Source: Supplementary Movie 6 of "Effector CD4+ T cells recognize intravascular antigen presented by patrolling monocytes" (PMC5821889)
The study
The authors use intravital multiphoton microscopy of glomeruli, the capillary tufts of the kidney, in living anaesthetised mice to study how immune cells behave there and how T cells might meet antigen inside blood vessels.

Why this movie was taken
Most of the imaging uses kidneys made hydronephrotic by earlier ligation of the ureter. This one is from an intact, non-hydronephrotic kidney of an untreated, uninflamed 3-week-old MHCII-EGFP mouse, as a comparison. EGFP fused to MHC class II (green) marks cells expressing MHCII, the molecule that presents antigen to CD4+ T cells. Blue is the vasculature, labelled with injected Qtracker 655. After a title card there is a single panel showing two adjacent glomeruli. The description gives a real duration of 21.5 min; the printed clock reads 22:00 (min:s) in the last frame. Z-stacks were generally taken every 30 s. Scale bar 20 µm. Arrows added by the authors point out cells.

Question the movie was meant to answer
In an intact, uninflamed kidney, where are MHCII-EGFP cells relative to the glomeruli, and what do they do over time?

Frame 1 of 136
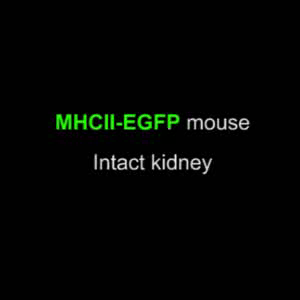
The glomerulus is a tuft of capillaries fed by an afferent arteriole and drained by an efferent one, where blood pressure drives plasma across endothelium, basement membrane and podocytes into Bowman's space. Its lumen also carries leukocytes, and work in other settings shows that neutrophils and monocytes can pause and crawl along these capillary walls even without inflammation. Outside the tuft, the kidney interstitium normally holds a network of branched mononuclear phagocytes, dendritic cells and macrophages, many of them MHCII-positive. MHCII displays peptides to CD4+ T cells, so where its carriers sit determines where a T cell could recognise antigen: within the bloodstream, or only after leaving it.

In this mouse the EGFP fusion reports MHCII-expressing cells without identifying their lineage; B cells and some monocytes could also carry it. Qtracker fills the plasma and outlines the perfused vessels, allowing intravascular cells to be separated from periglomerular ones. The intact kidney tests whether cell positions and behaviour seen after ureter ligation could be products of hydronephrosis, which itself recruits and alters phagocytes.

So far only the title card is shown, naming the reporter mouse and the intact kidney; no tissue is visible, so the baseline state of the cells remains to be seen.

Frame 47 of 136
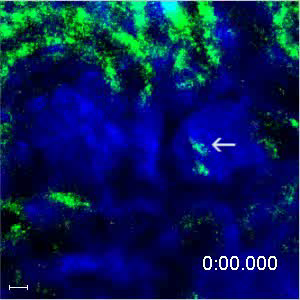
The uninflamed kidney already holds a few MHCII-expressing cells within a glomerulus, while most of the EGFP signal lies outside the tufts. At time zero, plasma Qtracker fills two neighbouring capillary tufts, showing that both are perfused. The right tuft contains two small EGFP-positive bodies, each roughly 15–20 µm long and the upper one arrowed; the left has no obvious one. Their overlap with plasma signal fits cells held inside capillaries, where they could display peptide to passing CD4+ T cells, but limited depth resolution leaves a mesangial position or cells just above or below the tuft possible.

Around the tufts, elongated cells such as the one below the left glomerulus are probably interstitial dendritic cells or macrophages. The dense bands above, curving around dark spaces, may be such cells packed between tubules, though tubular autofluorescence could contribute. One time point cannot show whether any cell is crawling or stationary.

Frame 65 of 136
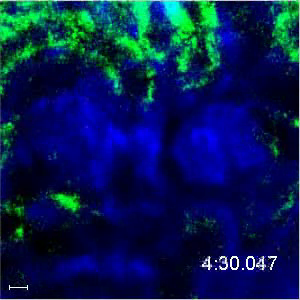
MHCII-expressing cells stop for a few minutes in these uninflamed tufts, then leave, while those outside stay put. In the right glomerulus the lower cell is gone by 1:00, and the arrowed one holds nearly the same spot through 2:00. At 2:30 it has stretched to about 26 µm by 7 µm and lies about 11 µm further on, with a faint second body nearby; both are gone at 3:00. That shape suggests a cell beginning to crawl or being drawn along its capillary before release. The left tuft gains an elongated cell by 0:30, with a smaller body beside it at that time only; the elongated one stays in place through 2:30 and has gone by 3:00. Neither tuft has a clear cell from 3:00 to 4:30.

Free-flowing cells would cross a capillary in seconds, so stays of at least 2 to 2.5 minutes suggest adhesion to endothelium or lodging in a narrow loop. This makes the mesangial residence I allowed earlier less likely. A small focal shift could contribute to the simultaneous losses, but the surrounding EGFP pattern persists. The cell below the left tuft becomes more compact without relocating, consistent with a resident interstitial phagocyte reshaping its processes.

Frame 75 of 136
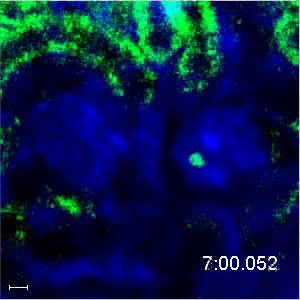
Both tufts keep receiving MHCII-expressing cells, but the visits at 5:00 and 6:00 are shorter than the first ones. A small cell is visible in the right glomerulus at 5:00 only. At 6:00 a thin streak crosses the left tuft and a compact body, about 15 µm across, sits at its outer margin, and both are gone by 6:30. Each of these therefore stayed less than about a minute, which fits circulating leukocytes slowing or catching briefly in capillaries. The streak may be a cell squeezed along a narrow loop or smeared by movement during the scan.

At 7:00 a rounded cell about 15 µm across occupies nearly the same part of the right tuft as the 5:00 visitor, within about 5 µm; how long it will stay cannot be judged yet. The repeated site could be a favoured capillary segment used by successive cells, or one cell slipping in and out of the imaged depth; the plasma pattern shifts slightly, so I cannot exclude the latter. The cell below the left tuft holds its place, reinforcing the contrast between resident cells outside the tufts and transient ones within.

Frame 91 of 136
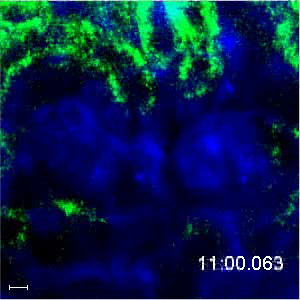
The right glomerulus holds MHCII-expressing cells for another two minutes or so, then both tufts empty. The 7:00 cell is still there at 7:30, irregular, about 10 µm away and with faint signal trailing beside it; a second, much smaller body lies about 35 µm off in the same tuft. At 8:00 one small body remains between those two positions, and it holds its place at 8:30 before fading to a trace at 9:00. If the large cell became the small one, it moved over 20 µm in 30 s, several times faster than the roughly 9 µm/min of monocytes patrolling kidney cortex (PMC5742122), so flow would have carried it. Equally, the large cell may have left while the smaller one, nearer the 8:00 position, lodged.

Plasma still fills both tufts from 9:30 to 11:00, so lost perfusion does not explain their emptiness. At 10:30 only, a bright, compact EGFP-positive body about 11 µm across appears outside the left tuft, over a plasma-filled vessel about 50 µm from the anchored cell. It is probably a leukocyte passing through an extraglomerular vessel, so brief visits are not restricted to the tufts. The anchored cell keeps its body in place and reaches a process sideways, swollen at its tip from about 9:00 to 10:30, as a resident phagocyte would.

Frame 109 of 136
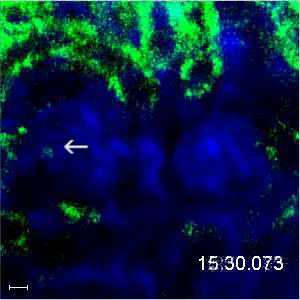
An MHCII-expressing cell has lodged in the left glomerulus after several minutes in which both tufts looked empty, and a second passes briefly through the right. The left cell, roughly 10–12 µm across, is present by 14:00 in the outer part of the tuft, arrowed by the authors, and keeps nearly the same place through 15:30. Its stay of at least 1.5 minutes resembles the first visits more than the fleeting ones around 6:00, and fits a leukocyte adhering to endothelium or wedged in a narrow loop. Its EGFP peak is less than half that of the earlier visitors, so it may carry less MHCII or lie only partly within the imaged depth. In the right tuft an elongated, brighter cell, about 16 µm by 6 µm, appears near the outer edge at 15:00 only, so it stayed less than a minute. Lodging and rapid passage thus happen side by side in neighbouring tufts.

Outside, a compact EGFP-positive spot at the left tuft's outer margin, seen intermittently since about 8:00, is brightest from about 13:00; it is probably a periglomerular phagocyte or one of its processes. The cell below that tuft remains anchored. The patch at the end of its side process is brightest from 12:30 to 13:30, dwindles by 15:00 and partly returns at 15:30, either local remodelling or a neighbouring cell moving through the imaged depth.

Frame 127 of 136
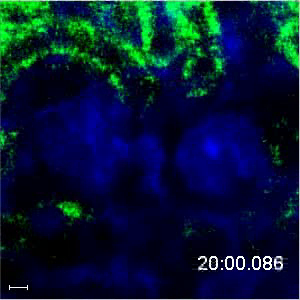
The MHCII-expressing cell in the left glomerulus makes the longest stop seen so far, then leaves. It holds nearly the same position from 14:00 to 19:00, is brightest around 16:00 to 17:30, shrinks through 18:30 and 19:00, and is gone at 19:30, a stay of about 5 minutes. That length favours adhesion to endothelium or firm lodging in a narrow loop over a passing snag. EGFP signal outside the tufts also weakens over these minutes, so the gradual fading could mean slow slippage out of the imaged depth before or instead of release into flow.

Briefer visitors pass through the same tuft. At 17:30 only, a brighter, larger EGFP-positive body appears at its edge, about 10–15 µm inward of the compact spot I called probably periglomerular; it may be a mobile cell or one passing through a peripheral capillary. The spot itself is still there at 18:00 and only then fades, so it is not clearly the same cell. At 19:30, as the lodged cell disappears, a diffuse streak about 25 µm long lies over capillaries elsewhere in the tuft, and it is gone at 20:00. It could be that cell released and smeared by flow, or another in transit. Both tufts stay perfused.

The cell below the tuft keeps its body anchored while its side patch dwindles, consistent with process retraction.

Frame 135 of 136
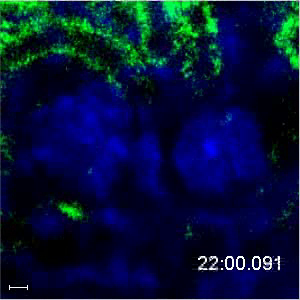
MHCII-expressing cells are entering both tufts again as the recording ends, mostly as small, brief visits. After two empty time points, a small EGFP-positive body appears in the middle of the right glomerulus at 21:00 and is gone by 21:30, when a fainter one sits near that tuft's outer edge and stays through 22:00. The left tuft holds a compact, fairly bright body at 21:30 only; the dimmer speck about 30 µm away at 22:00 could be the same cell carried along or a different one. These signals are smaller than the early visitors, so they may be cells only partly within the imaged depth; EGFP outside the tufts has also weakened, as a slow shift in depth would produce.

The cell below the left tuft keeps its position relative to the tufts for the whole recording while its processes change, as expected of a resident interstitial phagocyte. Over 22 minutes, this uninflamed, intact kidney thus shows intermittent intraglomerular visits lasting from under a minute to about five. Elsewhere, monocytes in intact, uninflamed glomeruli stayed about 17 minutes on average and neutrophils about 3.5 (PMC10909409), so most visits here are short by the monocyte standard. Such pauses could expose MHCII to passing CD4+ T cells, but no T cells are labelled here, so contact or antigen presentation remains untested.

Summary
Glomerular capillaries carry blood for filtration, and passing leukocytes can pause on their walls. In this intact kidney, Qtracker-labelled plasma filled both tufts throughout, while MHCII-EGFP cells came and went. At 0:00 the right tuft held two; the lower was gone by 1:00, and the arrowed one stretched and shifted at 2:30 before vanishing at 3:00. A left-tuft cell stayed from 0:30 to 2:30. Shorter visits followed at 5:00 and 6:00, then one or two cells occupied the right tuft from 7:00 to about 9:00. Neither tuft held a clear cell from 9:30 to 11:00, though a bright body appeared over a vessel outside the left tuft at 10:30. A dim cell in the left tuft kept its place from 14:00 to 19:00 and was gone at 19:30. Meanwhile single-time-point visitors appeared in the right tuft at 15:00, at the left tuft's edge at 17:30 and in the left tuft at 19:30. Small bodies appeared in both tufts from 21:00 to 22:00. Outside, the cell below the left tuft stayed anchored while its processes changed, as a resident phagocyte would. Adhesion or lodging in narrow loops probably explains the longer stops, though movement in depth could mimic some departures.

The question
The movie answers partly. Most EGFP signal lies outside the tufts, though tubular autofluorescence may contribute there; occasional MHCII-EGFP cells also appear within them, overlapping perfused capillaries. They stay from under a minute to about five, mostly in place, with possible displacements of about 10 to 30 µm. Frames 47–59 show early cells and their loss, 67–91 brief visits and emptying, 103–125 the longest stay beside briefer ones, and 131–135 the last small bodies. The cell outside the left tuft persists from frame 47 to 135. In the paper's hydronephrotic recording (Supplementary Movie 5), MHCII-EGFP cells likewise enter the tuft, and an EGFP-positive cell occupies the same outer part from about 12 to 42 minutes. Intraglomerular visits are therefore not peculiar to hydronephrosis, but one recording of each cannot compare their frequency or length. Thirty-second sampling and limited depth resolution leave crawling, exact intravascular position and individual identity unsettled. Without labelled T cells, antigen presentation remains untested here.

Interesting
First, the 5:00 and 7:00 visitors used nearly the same part of the right tuft. A narrow or adhesive capillary segment could catch successive cells, or one cell could have left and re-entered the imaged depth. Confidence is low; faster volumetric imaging with mapped stopping sites and flow, with and without integrin blockade, would test it.

Second, the left-tuft visitor that stayed longest was also among the dimmest, less than half as bright as the early ones. Lineages may differ: in healthy mouse kidney, vascular B cells lie almost exclusively in glomerular capillaries (PMC12064663), and monocytes also stop there (PMC10909409). It may instead have been partly out of depth. Confidence in the dimness is moderate, in its cause low; intravascular antibody labelling with lineage markers would separate these.

Third, the cell below the left tuft repeatedly reached a side process toward a patch that was largest from 12:30 to 13:30, faded by 18:00 and was absent at 22:00. It may be surveying the periglomerular space. Confidence is high for anchoring, moderate for remodelling; a CX3CR1 reporter and finer z-sampling would exclude a neighbouring cell.

